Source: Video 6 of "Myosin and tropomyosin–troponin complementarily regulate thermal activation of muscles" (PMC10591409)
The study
The authors use an infrared laser (1,455 nm) to heat isolated muscle myofibrils and, in an in vitro motility assay, purified filaments on myosin-coated glass. They compare skeletal and cardiac proteins, with and without calcium.

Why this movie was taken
It shows one protein combination, reconstituted cardiac thin filaments (rabbit skeletal actin, human alpha-tropomyosin, bovine cardiac troponin) on rabbit fast skeletal heavy meromyosin, in relaxing solution with ATP and almost no calcium (pCa 9). There are no cells. The bright lines are filaments labelled with rhodamine-phalloidin, which marks actin. Single fluorescence panel, 30 frames per second, clock in seconds at top left, about 6.9 s in all. Scale bar 10 µm. Temperature before heating is 23°C. The laser is focused at a yellow circle (not visible in the first and last frames) at the high level; the rise is 17, 16 and 14°C at 10, 30 and 50 µm from the focus. Heating on skeletal myosin lasts 2 s; its start time is not stated.

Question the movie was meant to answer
How, if at all, does local heating affect the behaviour of these filaments without calcium?

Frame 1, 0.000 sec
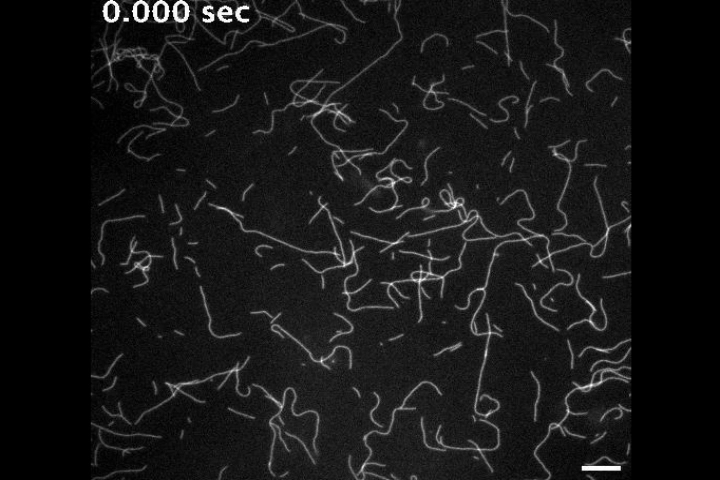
The filaments here are rebuilt cardiac thin filaments: actin strands carrying tropomyosin along their length, with a troponin complex about every 38 nm. They lie on a lawn of skeletal heavy meromyosin, the two-headed motor fragment of myosin, which is unlabelled. With ATP present, these heads can hydrolyse it and push actin along the glass. In muscle, calcium binding to troponin C normally permits this, by releasing troponin I from actin so that tropomyosin can shift away from the myosin-binding sites. At pCa 9 the troponin C regulatory site should be empty, so most filaments should be switched off even though the motors have fuel. The experiment asks whether warmth alone can loosen this block.

At 23°C, before any visible laser mark, rhodamine-phalloidin shows many intact filaments, from short fragments to strands tens of micrometres long, often bent, looped or crossing. They are sharp along most of their length, so they lie close to the surface, probably held by brief, weak contacts with myosin heads that do not add up to sliding. Their bends could be left from how they landed, and one frame cannot show whether they move. The off state is therefore an expectation from the calcium level, to be tested against the next frames.

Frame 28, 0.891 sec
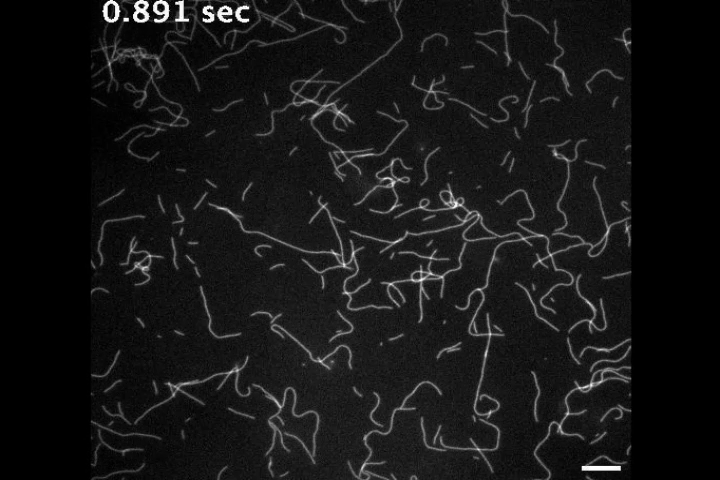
The thin filaments stay switched off at 23°C, which supports the off state that the first note could only assume. Over 0.9 s the long strands, hairpins and loops keep their paths and nearly all ends stay put. Unregulated actin on fast skeletal myosin typically slides a few micrometres per second near this temperature, so a filament that was switched on should have moved visibly along its own path.

What does move is mostly loose ends and short pieces, which swing or shift sideways by about a micrometre without consistent forward travel. At the far right, a short filament is displaced until it appears to meet its neighbour, though joining cannot be told from overlap. This looks like thermal motion of segments between attachments, probably short-lived, weak myosin contacts that hold actin near the glass without driving it. No laser mark has appeared, so this serves as the unheated baseline.

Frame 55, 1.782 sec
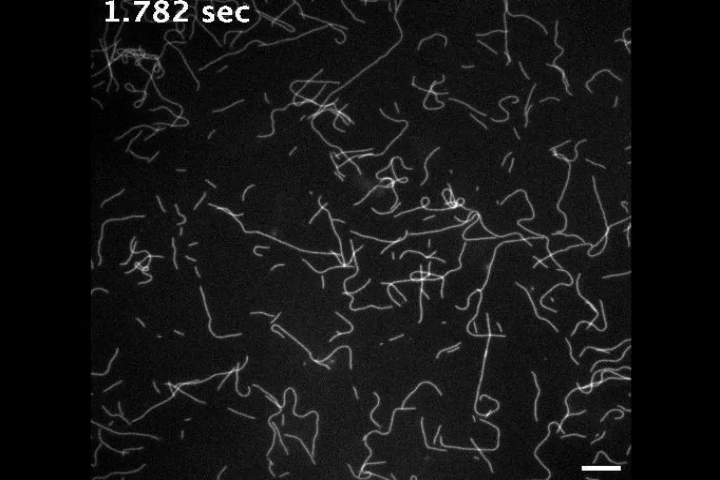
The thin filaments remain switched off, extending the unheated baseline to almost 1.8 s with no laser mark yet. Long strands, hairpins and small closed loops still keep their paths. Even slow sliding should have begun to add up by now, so the tropomyosin-troponin block appears stable at 23°C despite available ATP.

Movement is again limited to free ends and lightly held segments. In the crowded central region, one filament bows from a nearly straight line into a shallow arch without travelling along its length, and a few short pieces tilt or shift. This fits thermal bending between attachment points, with weak myosin contacts probably breaking and re-forming, rather than directed pushing by the motors. Toward the far right, a gap now separates two filaments that had appeared to touch, which favours chance overlap over true joining in the earlier contact.

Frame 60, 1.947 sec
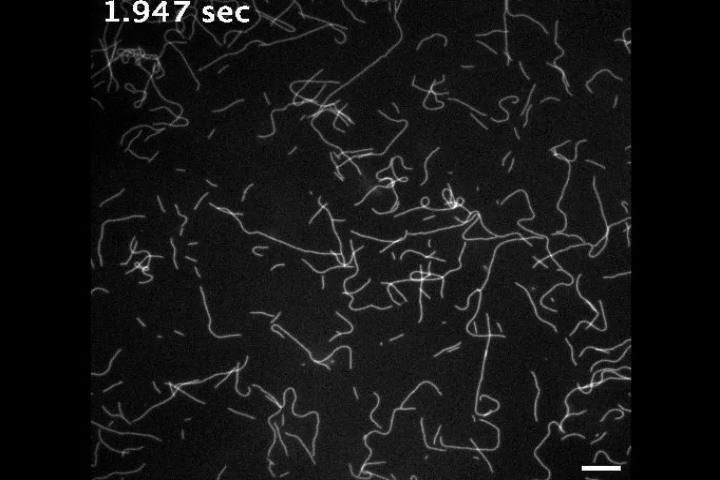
The thin filaments show no sign of switching on. Long strands, hairpins and the small closed loops in the central region keep their paths, and their ends do not advance. This step lasts only 0.165 s, in which a filament sliding at a few micrometres per second would cover roughly half a micrometre, so it is a weak test on its own. Its value is in extending the unheated baseline, still with no laser mark, to almost 2 s.

Only lightly held pieces change shape. On the left side, a short hooked filament straightens somewhat, and a loose tail below the tangled cluster bends into a curve. These are sideways changes without travel along the filament, as expected if thermal motion bends segments between brief myosin contacts. Tropomyosin and troponin are probably still keeping most strong-binding sites unavailable, although the movie shows only the lack of sliding, not tropomyosin's position.

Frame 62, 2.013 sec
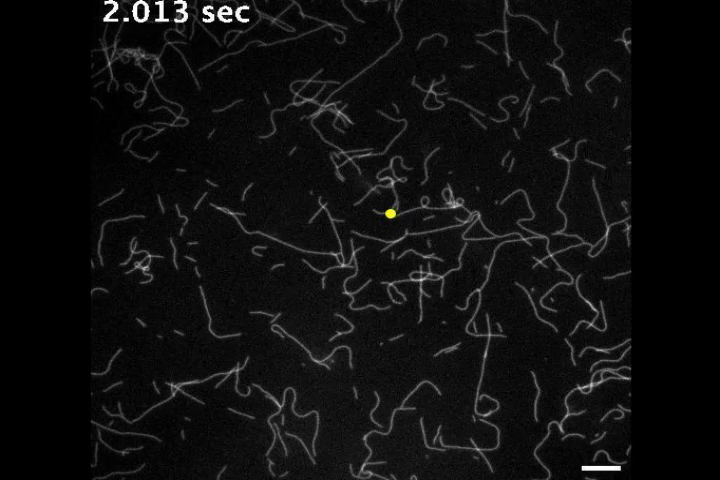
The thin filaments are now warming: the laser mark appears by 1.980 s, rhodamine-phalloidin dims in that same frame, and it dims further by 2.013 s while its strands keep their shape. Rhodamine emits less when hot, and the first drop is about a fifth near the focus but under a tenth beyond 60-70 µm. That gradient fits local heating of the dye rather than loss of actin or a change in display. With rises of 17°C at 10 µm and still 14°C at 50 µm, filaments well beyond the focus should be climbing toward 37–40°C, though the dimming is still deepening, so they are probably not there yet.

No clear sliding has begun. Long strands, hairpins and small loops near the focus hold their paths, and most ends stay put. One short filament below the focus may have shifted by about half a micrometre, within the wobble seen before heating. This is a weak test: only 0.03–0.07 s of heating has passed, in which even a filament moving at 10 µm/s would cover less than a micrometre. Whether tropomyosin-troponin still blocks the motors remains open.

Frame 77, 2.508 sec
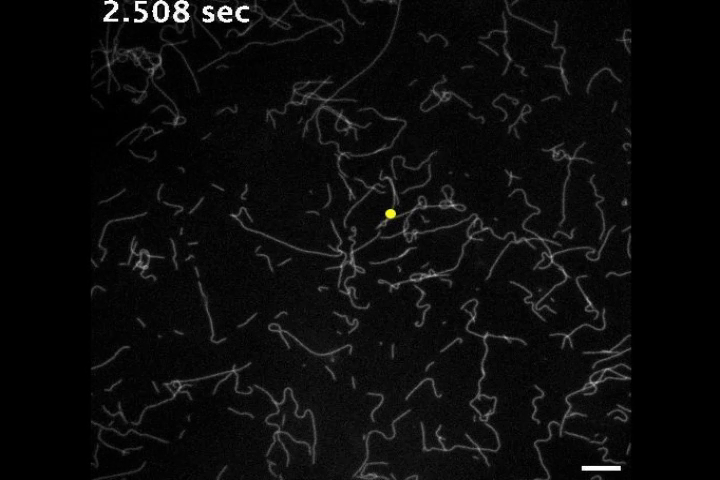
The thin filaments switch on with almost no calcium. Motion near the focus rises above the thermal wobble about 0.1 s after the laser mark appears, and soon many filaments are clearly sliding along their own paths in different directions. The strand just below the focus draws its left end along by 7–8 µm over the interval, and the long strand to the left retracts its far end about 7 µm. These averages, near 15 µm/s, match earlier work on this protein combination without calcium, which found no sliding at 25°C and 14.5 µm/s at 40.8°C (PMC7179743). Convection would sweep neighbours together, so motor action fits better.

Motor forces also bend and sort actin. Straight strands below the focus buckle into waves, probably pushed from behind against held segments. Below and to the right, a gap opens near 2.2 s where a curved strand leaves a hooked filament. The junction had been nearly twice as bright as either strand since before heating, so these are probably two overlapping filaments sliding apart, not one breaking. Movement weakens with distance, and some strands toward the edges barely move, perhaps because they are cooler or more firmly held.

Heat has probably loosened tropomyosin-troponin on actin, letting strongly bound myosin heads open further sites. Only cooling can show whether this is reversible.

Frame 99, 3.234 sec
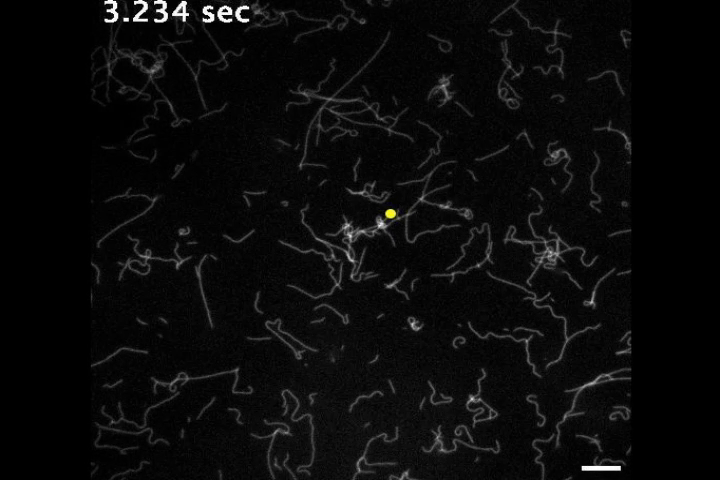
The thin filaments stay switched on while the laser is on: sliding continues for the whole 0.73 s with no sign of fading. One long strand above the focus enters the field completely as its trailing end follows its own curve at roughly 14 µm/s and its other end extends past the crossing. A nearly straight filament more than 50 µm left of the focus also slides, and strands farther out change course. A long filament near the lower left edge, about 75 µm away, advances more slowly, at roughly 7 µm/s. The response weakens with distance, so a smaller temperature rise probably explains the sluggish filaments there, though firmer attachment could add to it.

Motor force now crumples actin. A hooked filament below the focus winds into a tight ball, and tangles beside the focus and to its right grow denser, brighter through overlap. Probably heads that cannot release, or crossing filaments, hold the front while active myosins push the rest forward. Near 3.05 s a gap opens in a wavy strand right of the focus, but a break is unlikely: its bright hump was probably two overlapping filaments, since one tip emerges below it while the other's tail slides away. Reversibility remains untested.

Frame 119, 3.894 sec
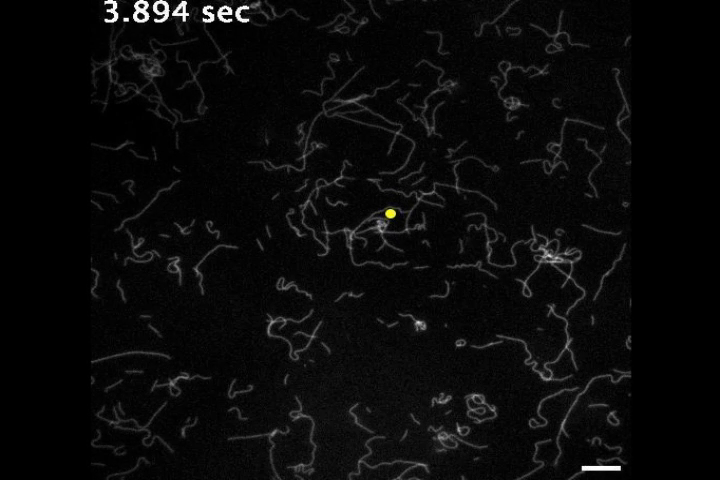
The thin filaments stay switched on through about 1.9 s of heating, so warmth appears to sustain activation rather than trigger a brief burst. The long strand above the focus draws its trailing end along by another 11 µm or so, near 16 µm/s. The straight filament more than 50 µm to the left, where the rise is about 14°C, slides at about 14 µm/s and steers its front around a sharp bend. Filaments about 75 µm away, near the left and lower left edges, slide at roughly 9–11 µm/s, so activation reaches well beyond the focus but the motors probably run slower where it is cooler.

The crowded tangle beside the focus now opens, and one strand emerges below it, turns and runs straight toward the right. The crumpling noted earlier was therefore partly temporary: held fronts probably released or changed direction, letting active myosins pull the slack out. The ball below the focus stays compact, and near 3.8 s a separate short filament slides into it and now looks like its tail, while filaments farther down coil into new loops.

At lower left, a long strand's trailing end slides past the tip of an angled filament it had been crossing, which leaves a gap at the corner without any break. With the laser still on, reversibility remains untested.

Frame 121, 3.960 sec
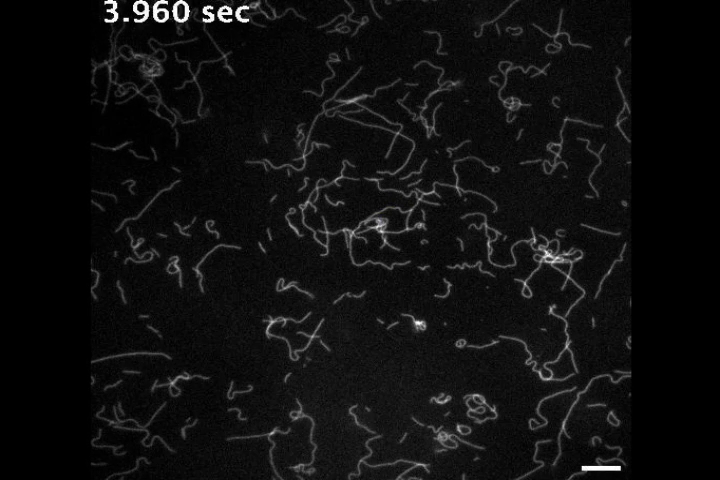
The thin filaments have just lost their heat source, and this is the start of the reversibility test. The laser mark is gone by 3.927 s, about 1.95 s after it appeared, matching the 2 s pulse. Rhodamine-phalloidin brightens in that frame and again by 3.960 s, reversing the dimming seen at onset. The first jump is again larger near the focus than far from it, which supports local cooling of the dye over bleaching, actin loss or a display change.

Sliding has not clearly stopped: the strand running right below the focus and the straight filament far to its left each advance their fronts by roughly 0.8 µm. Most of that may fall in the first half of the interval, but so small a difference cannot establish slowing.

Several short filaments below the focus, nearly straight before, become kinked. Perhaps their fronts are stalling as tropomyosin-troponin re-blocks actin while bound heads behind still push, but similar buckling occurred during heating. Longer cooling must show whether the motors are switched off.

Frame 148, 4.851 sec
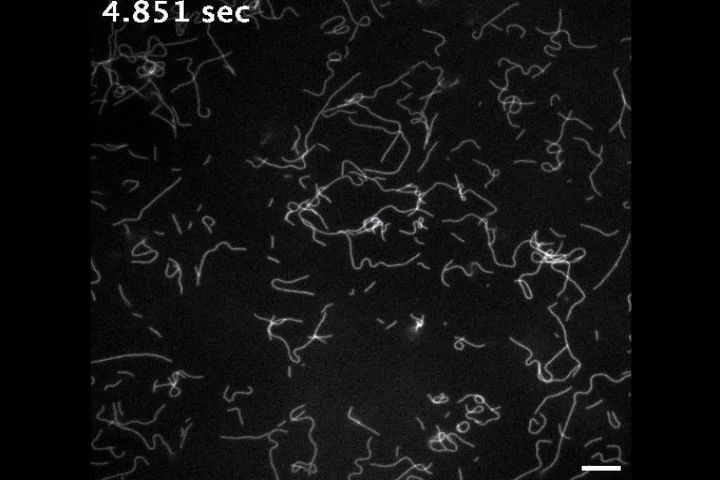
The thin filaments switch off again as they cool, so activation by heat is reversible. Arrest is quick: the trailing ends of the long strand above the focus and of the straight filament far to the left nearly stop within about 0.15 s of laser-off, and overall movement levels off by about 4.3 s. Over the 0.9 s the straight filament's front gains only 1–2 µm, where its heated rate would have carried it more than 10 µm. A few strands near the focus creep a further 2–4 µm, partly by straightening.

Tropomyosin-troponin has probably returned to its blocking position as myosin heads detach with ATP. Slower motors cannot alone explain near-arrest, because the same proteins switched on by calcium slide at about 6 µm/s at 25°C (PMC7179743). Rigid locking fits poorly too: the hooked filament below the focus opens into a hairpin, short waves merge into fewer, wider bends as the pushing force fades, and faint blurred segments suggest parts lifting off the glass.

Below the focus, short filaments that had slid over one another during heating separate by 4.03 s, and the filament that ran into the tight ball is drawn in a little further. The coils and tangles largely remain, so the switch reverses but the rearrangement does not.

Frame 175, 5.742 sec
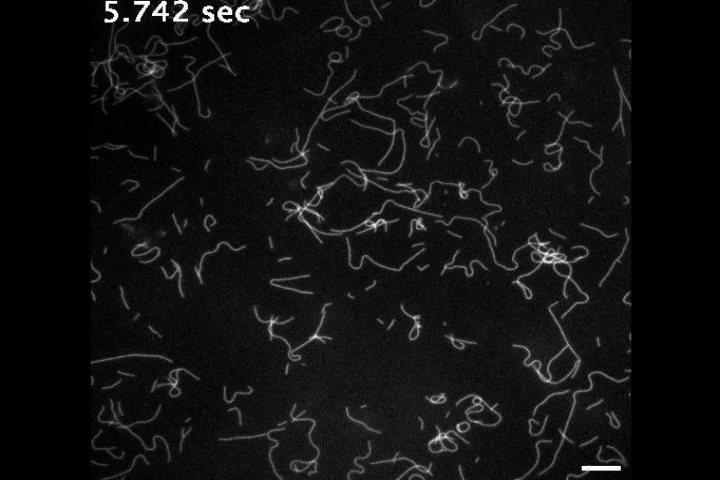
The thin filaments remain switched off through about 1.8 s of cooling, so the return of inhibition is stable. The filament far to the left that had been straight during heating now bends gently, but it does not travel: one end stays put and the other swings only about 1 µm, although it would have slid more than 10 µm at its heated rate. As at baseline, the troponin-tropomyosin block probably again keeps myosin from driving sustained sliding, even with ATP present.

What moves now is probably elastic recoil and thermal bending. The hairpin below the focus straightens its arms, and a wavy strand crossing near the focus pulls taut, its end extending by 2–3 µm as its bends and the tangle behind it loosen. The tight ball below the focus stays compact until about 5.15 s, then opens by 5.45 s into a loop; its blur clears as it does, so a lifted part probably settled onto the glass. The short filament that had run into the ball during heating springs back out of it as the coil loosens. Some motor-made coils therefore relax once weakly held, though tangles right of the focus persist.

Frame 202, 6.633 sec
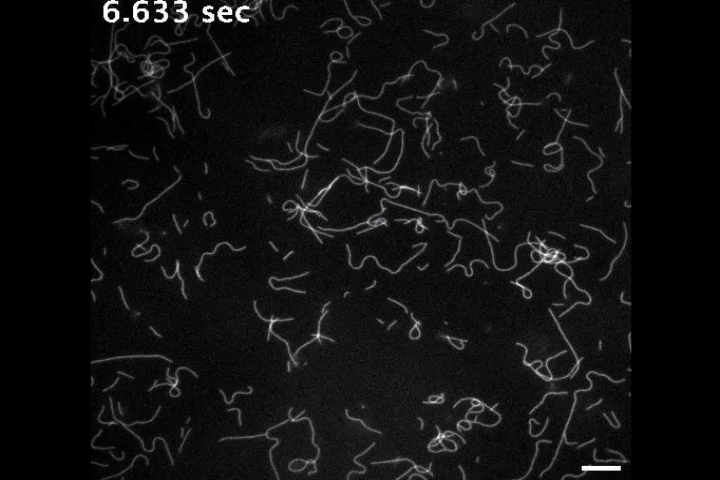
The thin filaments are still switched off 2.7 s after the laser stopped, longer than the heating itself lasted. The filament far to the left that had slid during heating keeps its path, with any end shift about 1 µm or less, and the long strand above the focus does not advance.

Thermal bending and elastic relaxation continue, so the filaments are weakly held rather than locked in rigor. The hairpin's arms bow while its turn rounds out, a short piece nearby rotates, and a double loop at the left partly opens into a wavy strand. Right of the focus, two touching filaments separate, while a short piece swings until it meets a wavy filament, probably by chance overlap. The tight tangle at the right persists.

Loose attachment argues against rigor but not, by itself, against motors damaged by heat. Two things make a restored troponin-tropomyosin block likelier. Sliding stayed fast until heating ended, and in the study's companion recording with calcium, filaments on the same type of myosin keep sliding after an equal pulse. A second pulse here would be the direct test.

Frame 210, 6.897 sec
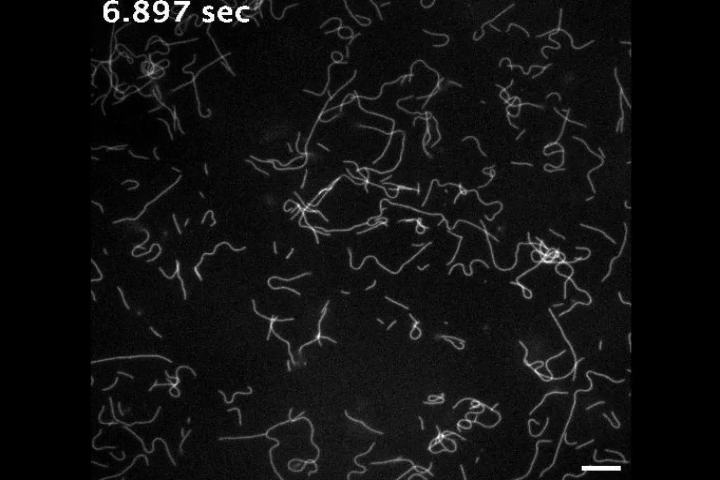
The thin filaments stay switched off to the end of the movie, almost 3 s after the laser mark disappeared. In these last 0.26 s the formerly sliding filament far to the left and the strands above the focus hold their paths, although heated sliding would have carried them roughly 3–4 µm.

Thermal bending continues on weakly held actin: the hairpin's arms splay, a small ring to its upper left opens into a hook, and short pieces nearby tilt. Below the focus, a gap becomes clearer between the loop left by the ball and the filament leading into it, which straightens. That filament had run into the ball during heating, so this is probably two filaments parting rather than one breaking. Tangles made during heating persist.

Overall, warming switched on sliding without calcium and cooling stopped it, probably because heat reversibly weakens troponin-tropomyosin inhibition and lets myosin bind. The movie shows only the sliding; tropomyosin's position is inferred, and one pulse cannot test repeatability.

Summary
Actin strands carrying tropomyosin and cardiac troponin lie on skeletal heavy meromyosin, whose heads can use ATP to drive sliding. Without calcium, troponin-tropomyosin normally keeps most myosin-binding sites blocked. At 23°C (0–1.95 s) filaments kept their paths, and only loose ends and short pieces wobbled thermally, so weak contacts held them without propelling them. The laser mark appeared by 1.98 s, rhodamine-phalloidin dimmed most near the focus because the dye warmed, and filaments near the focus began sliding along their own paths about 0.1 s later. Sliding lasted throughout heating, at roughly 13–17 µm/s out to about 55 µm and 9–11 µm/s near 75 µm, and it buckled, coiled and tangled the strands. The mark was gone by 3.93 s and brightness largely recovered. Long filaments nearly stopped within about 0.15 s, residual creep mostly faded by 4.3 s, and sliding stayed off to 6.90 s while bent filaments relaxed and thermal wobble returned. The likeliest mechanism is reversible weakening of troponin-tropomyosin inhibition, perhaps reinforced by strongly bound heads.

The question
Local heating switches on sliding of these cardiac thin filaments without calcium, and cooling switches it off. The movie answers this clearly for behaviour: filaments hold their paths from 0 to 1.947 s, slide at 2.508, 3.234 and 3.894 s, and are nearly stationary from 4.851 to 6.897 s. Different directions of travel argue against convection. The response weakens with distance from the focus, as expected if temperature sets it. The speeds match earlier work on the same proteins without calcium: no sliding at 25°C, a start above about 35°C, and 14.5 µm/s at 40.8°C (PMC7179743). In companion recordings with skeletal thin filaments, a rise of only 3°C leaves them still, and filaments with calcium keep sliding after an equally strong pulse, so laser light alone and motor damage are unlikely explanations. The mechanism is answered only partly. Tropomyosin's position is not visible; partial dissociation from actin and a structural change in troponin or tropomyosin have both been proposed (PMC7179743), and one pulse cannot show repeatability. The movie also gives no activation threshold.

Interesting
1. Heated filaments buckle, coil and run into one another, yet the gaps examined closely (near 2.2, 3.05, 3.4 and 4.0 s) look like overlapping filaments sliding apart, not breaks. Motor force may bend these filaments far more readily than it severs them. I am fairly sure for these cases, but breaks elsewhere are possible. Two-colour filaments and varied motor density would test it.

2. Activation and arrest are both fast: about 0.1 s to start, and about 0.15 s to near-arrest. Inhibition may follow temperature closely rather than persist through bound heads, and such quick recovery argues against tropomyosin-troponin escaping fully into solution. I am confident of the times but less so of the inference. Labelled tropomyosin, a calibrated thermal dye and repeated pulses would help.

3. Some coils open after cooling (the ball below the focus, by 5.45 s, releasing a filament that had run into it), while the tangle at the right persists. Switched-off filaments may be held weakly enough for elastic recoil, with tangles trapped by crossings. I am moderately sure. Compare relaxation at different ionic strengths and motor densities, and with unentangled filaments.

